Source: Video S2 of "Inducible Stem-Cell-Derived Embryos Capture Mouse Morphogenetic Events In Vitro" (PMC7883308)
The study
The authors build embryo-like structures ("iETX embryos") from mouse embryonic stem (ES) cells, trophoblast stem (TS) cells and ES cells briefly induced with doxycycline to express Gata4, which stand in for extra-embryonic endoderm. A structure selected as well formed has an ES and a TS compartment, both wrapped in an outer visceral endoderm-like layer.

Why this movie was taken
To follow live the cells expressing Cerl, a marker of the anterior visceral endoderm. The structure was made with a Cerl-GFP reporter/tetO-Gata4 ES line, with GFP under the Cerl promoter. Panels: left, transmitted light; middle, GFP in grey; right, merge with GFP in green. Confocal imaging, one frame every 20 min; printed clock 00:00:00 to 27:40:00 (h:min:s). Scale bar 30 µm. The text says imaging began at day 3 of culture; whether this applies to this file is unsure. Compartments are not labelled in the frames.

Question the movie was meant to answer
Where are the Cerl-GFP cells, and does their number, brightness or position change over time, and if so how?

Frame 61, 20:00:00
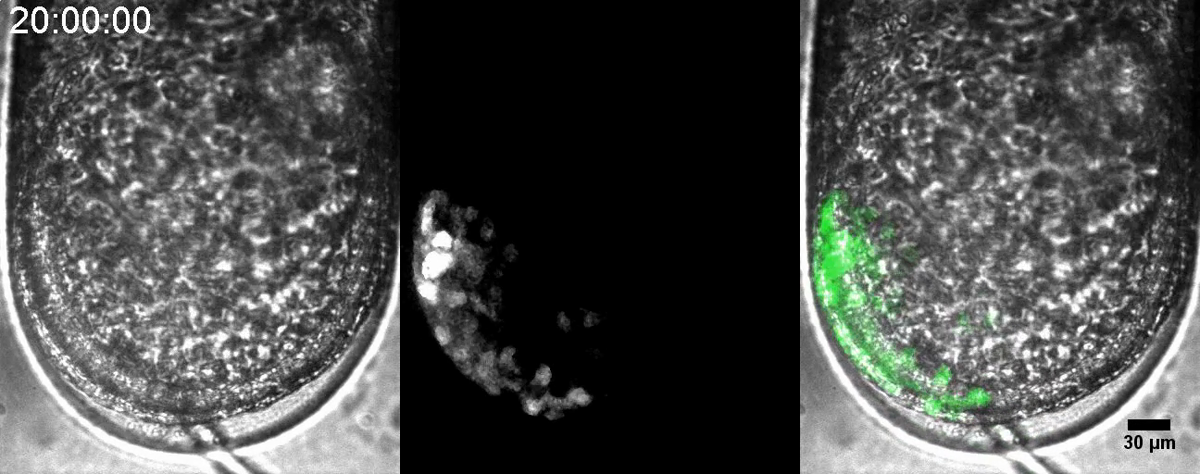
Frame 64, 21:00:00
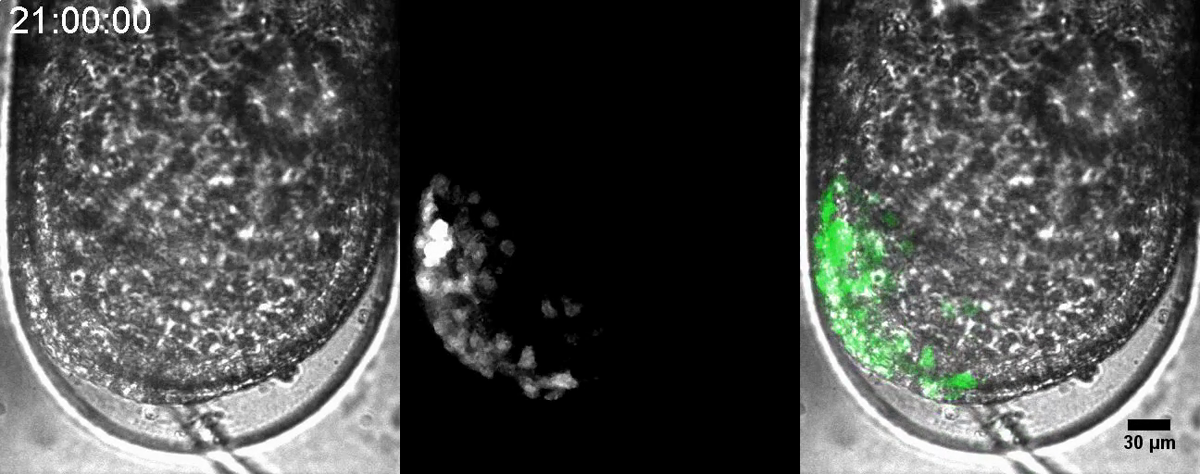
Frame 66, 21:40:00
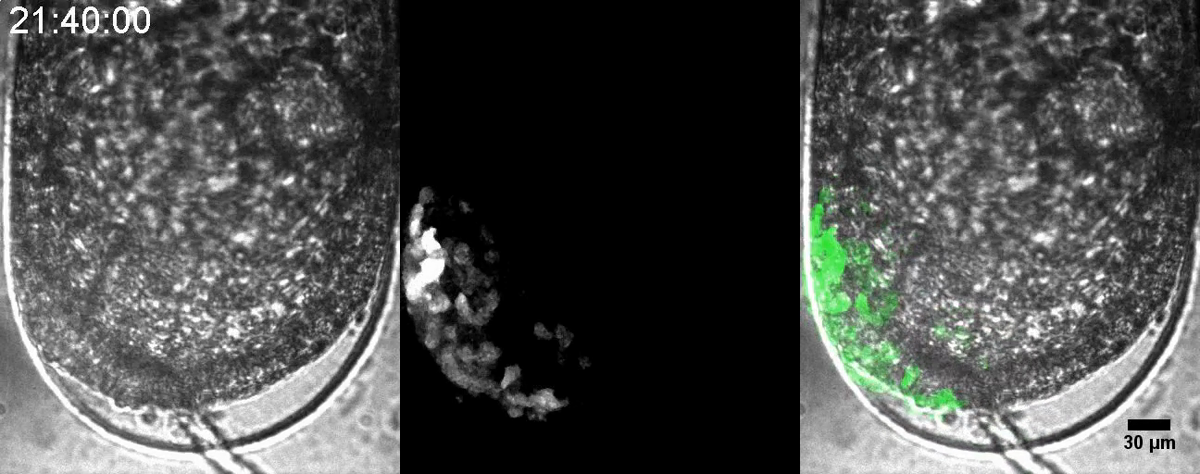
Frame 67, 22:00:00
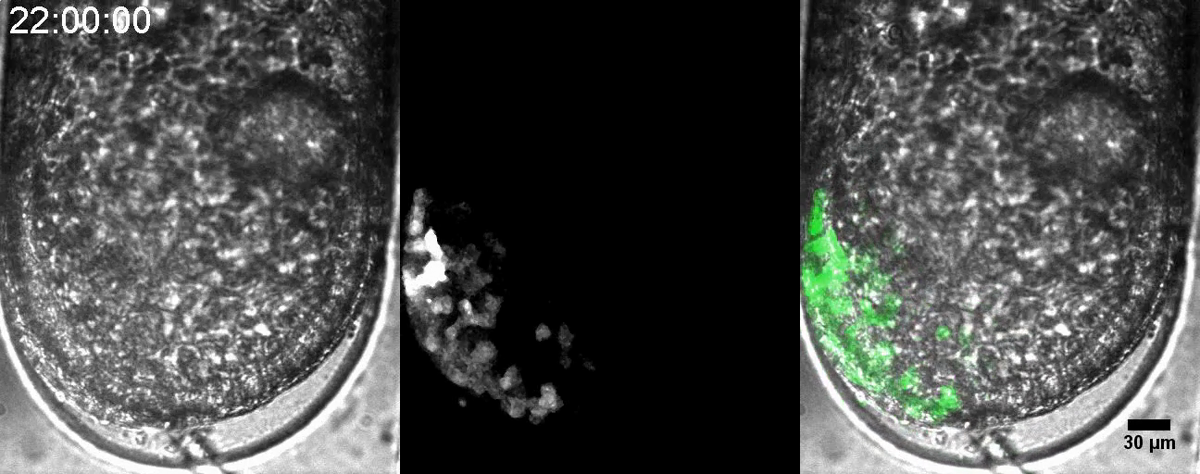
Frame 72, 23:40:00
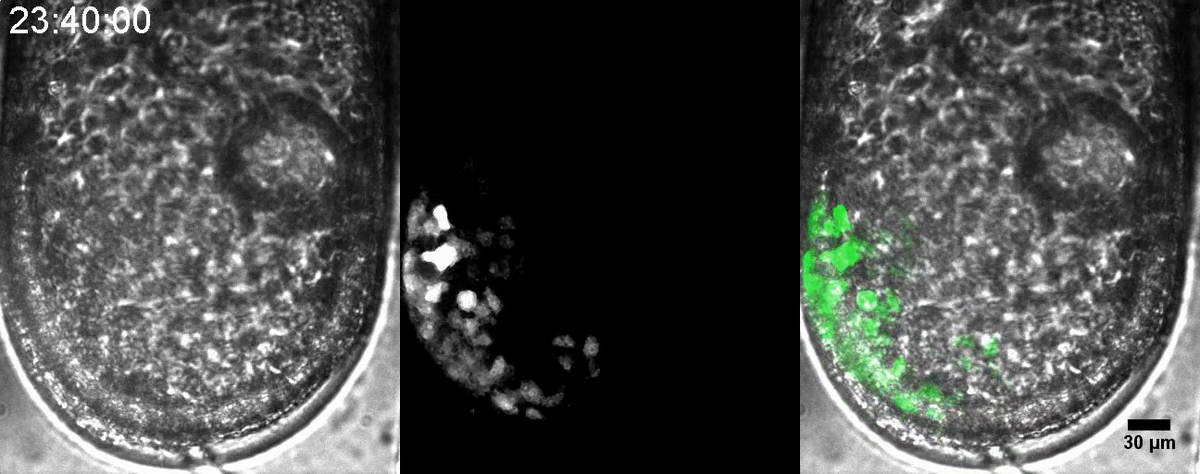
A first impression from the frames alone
Bouts of Cerl-cell climbing may be timed to the lobe's refilling phases. Seen, using positions in the notes: the climbs at 18:20-19:20 and 22:00-23:40 fall while the wall gap is narrowing. The smaller gain at 24:40-26:40 does too, while the 20:00-22:00 pause includes a sudden retraction. The last climb (26:40-27:40) fits less well, because the gap reopens somewhat. Inference: either stretching of the lobe contributes to apparent migration, or tension in the epithelium gates real migration. Unlabelled flank tissue did not rise with the cells, which favours a true component, but it may lie at another depth. This bears directly on how bouts are interpreted.

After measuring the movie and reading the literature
Marked cells rise as the lobe shrinks back
In one embryo-like structure the marked cells' apparent climbing bouts partly follow the swelling and shrinking of the lobe under them, and whether they seem timed to swelling or to shrinking depends on the reference frame, so the bouts do not show that swelling triggers migration.

What cannot be settled comes first. The needed test, surface cells with and without Cerl tracked in 3D across many cycling structures, is impossible here: there is one structure with two full retractions.

The lobe grows until it fills its well. From about 20:20 it pulls back twice, quickly (frames 62-64 and 72-76), and refills slowly. The wall is still meanwhile, so these cycles are real.

Climbing timed to refilling is not confirmed. Between frames 66 and 67 the field shifts 10.7 µm, which produces the cells' reported pause: three cells move -0.3, -4.9 and -2.6 µm in raw coordinates but climb 10.4, 5.8 and 8.1 µm after correction. Relative to the well, the patch climbs at 0.18 and 0.31 µm/min in the two retractions, against 0.02-0.04 in the two refilling windows. Yet only 4 of 7 retraction frame pairs show strong lift, and only 2 of 5 single cells have a nominally significant link. In the reader's favour, the leading cell did climb during refilling at 22:00-23:40, 15.8 µm in 1.7 h, and the climb before frame 60 is real, though without net gap change.

The authors' aligned tracks of this structure (Video S4) give the opposite sign in 5 of 5 cells, because the alignment follows the lobe (offset against gap r=0.82). Apparent timing depends on the reference frame.

Unlabelled distal and flank tissue moves up in 7 of 7 retraction pairs and mostly down in refilling, while proximal tissue does not follow. This supports the reader's first suggestion, that lobe deformation contributes to apparent migration. The patch still rises about 57 px net against about 11 px for left-flank tissue, so a true migratory component is likely. A steady speed of 0.08 µm/min plus about half the tissue velocity fits, but explains a third of the variance, and for the upper patch the carried part is not distinguishable from zero.

Tension gating is untested rather than excluded. Full tissue subtraction leaves faster climb in refilling (2.75 against 0.14 px/frame), but 5 of 22 circular shifts match its link to the gap. Two other structures show no cycles by outline area, a weak negative without a positive control.

The paper reports migration and drift correction, not the cycles, in the text and figures read. The nearest opened paper links uneven AVE speed to cell division. What remains is a caution for one structure: short-term AVE speed needs local tissue correction.

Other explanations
(A) Tension gates true migration during refilling. FOR: full subtraction of tissue motion (k=1) leaves 2.75 px/frame in refilling and 0.14 in retraction (left flank), or 4.78 and 1.57 (right flank); upper patch 3.59 and -0.57. The leading cell climbs at 67-72. In Video S4 the climb is in refilling in 5 of 5 cells. Noise in tissue velocity would lower the fitted k, so k=1 is not firmly excluded. AGAINST: residual against gap change r=-0.20, with 5 of 22 circular shifts as extreme (2 of 22 for upper patch, r=-0.40). Not separable here. About 0.2.
(B) Retraction drives true migration. FOR: 72-75 is the fastest patch climb after frame 60. AGAINST: unlabelled left flank and distal tissue rise 5-14 px/frame there, and in Video S4 three cells move only -2.6, 1.5 and 1.8 µm. About 0.08.
(C) Stage or focus artefact alone. FOR: explains the 20:00-22:00 pause and frame 66. AGAINST: wall still through both retractions. About 0.05.
(D) New GFP onset or projection change instead of movement. AGAINST: the same bright cells are followed across frames. A share from tilting in depth cannot be tested in 2D. About 0.07.

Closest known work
Nearest opened: PMC6553843: in mouse embryos AVE speed is not constant, 2.2 µm/h before and 5.7 µm/h after a wave of visceral-endoderm division. Same: uneven AVE speed. Differs: cause is division; speed is leading cell to distal tip, a distance that a lobe retraction would itself alter. PMC7883308 (source, opened): same structure and tracks, drift corrected, no analysis of volume cycles. PMC11511681 (opened at matching passages): AVE cells surge and then slow near the boundary; no volume cycles in those passages. Abstracts only: PMC3274502, PMC3042994, PMC6912163, PMC11999871: AVE rearrangement, or lumen volume in other systems. Left as new: only the caution that lobe cycles and the alignment used can reverse the apparent timing of AVE climbing, in one structure.

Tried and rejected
Distances between tracked cells, a frame-free strain measure: 3 of 5 pairs lengthen in refilling and shorten in retraction (red-yellow, blue-orange, red-orange; for example +1.55 and -1.56 px/frame), and 2 of 5 shorten in both; r with gap change -0.17 to -0.42, so weak. It agrees in direction with stretching during refilling. Topmost-GFP front: distorted by dim cells and left-edge clipping after frame 67. Round dark body as landmark: drifts distally and hardly responds to retraction. Frame 66 (defocused) and frames 52-53 (change in wall appearance) were left out of the tests. Gap readings before frame 60 are noisy; tests use frames 60-84. Outline area in S1 and S5 lacks a positive control. Nominal p-values treat successive frames as independent; circular shifts and block resampling were added.

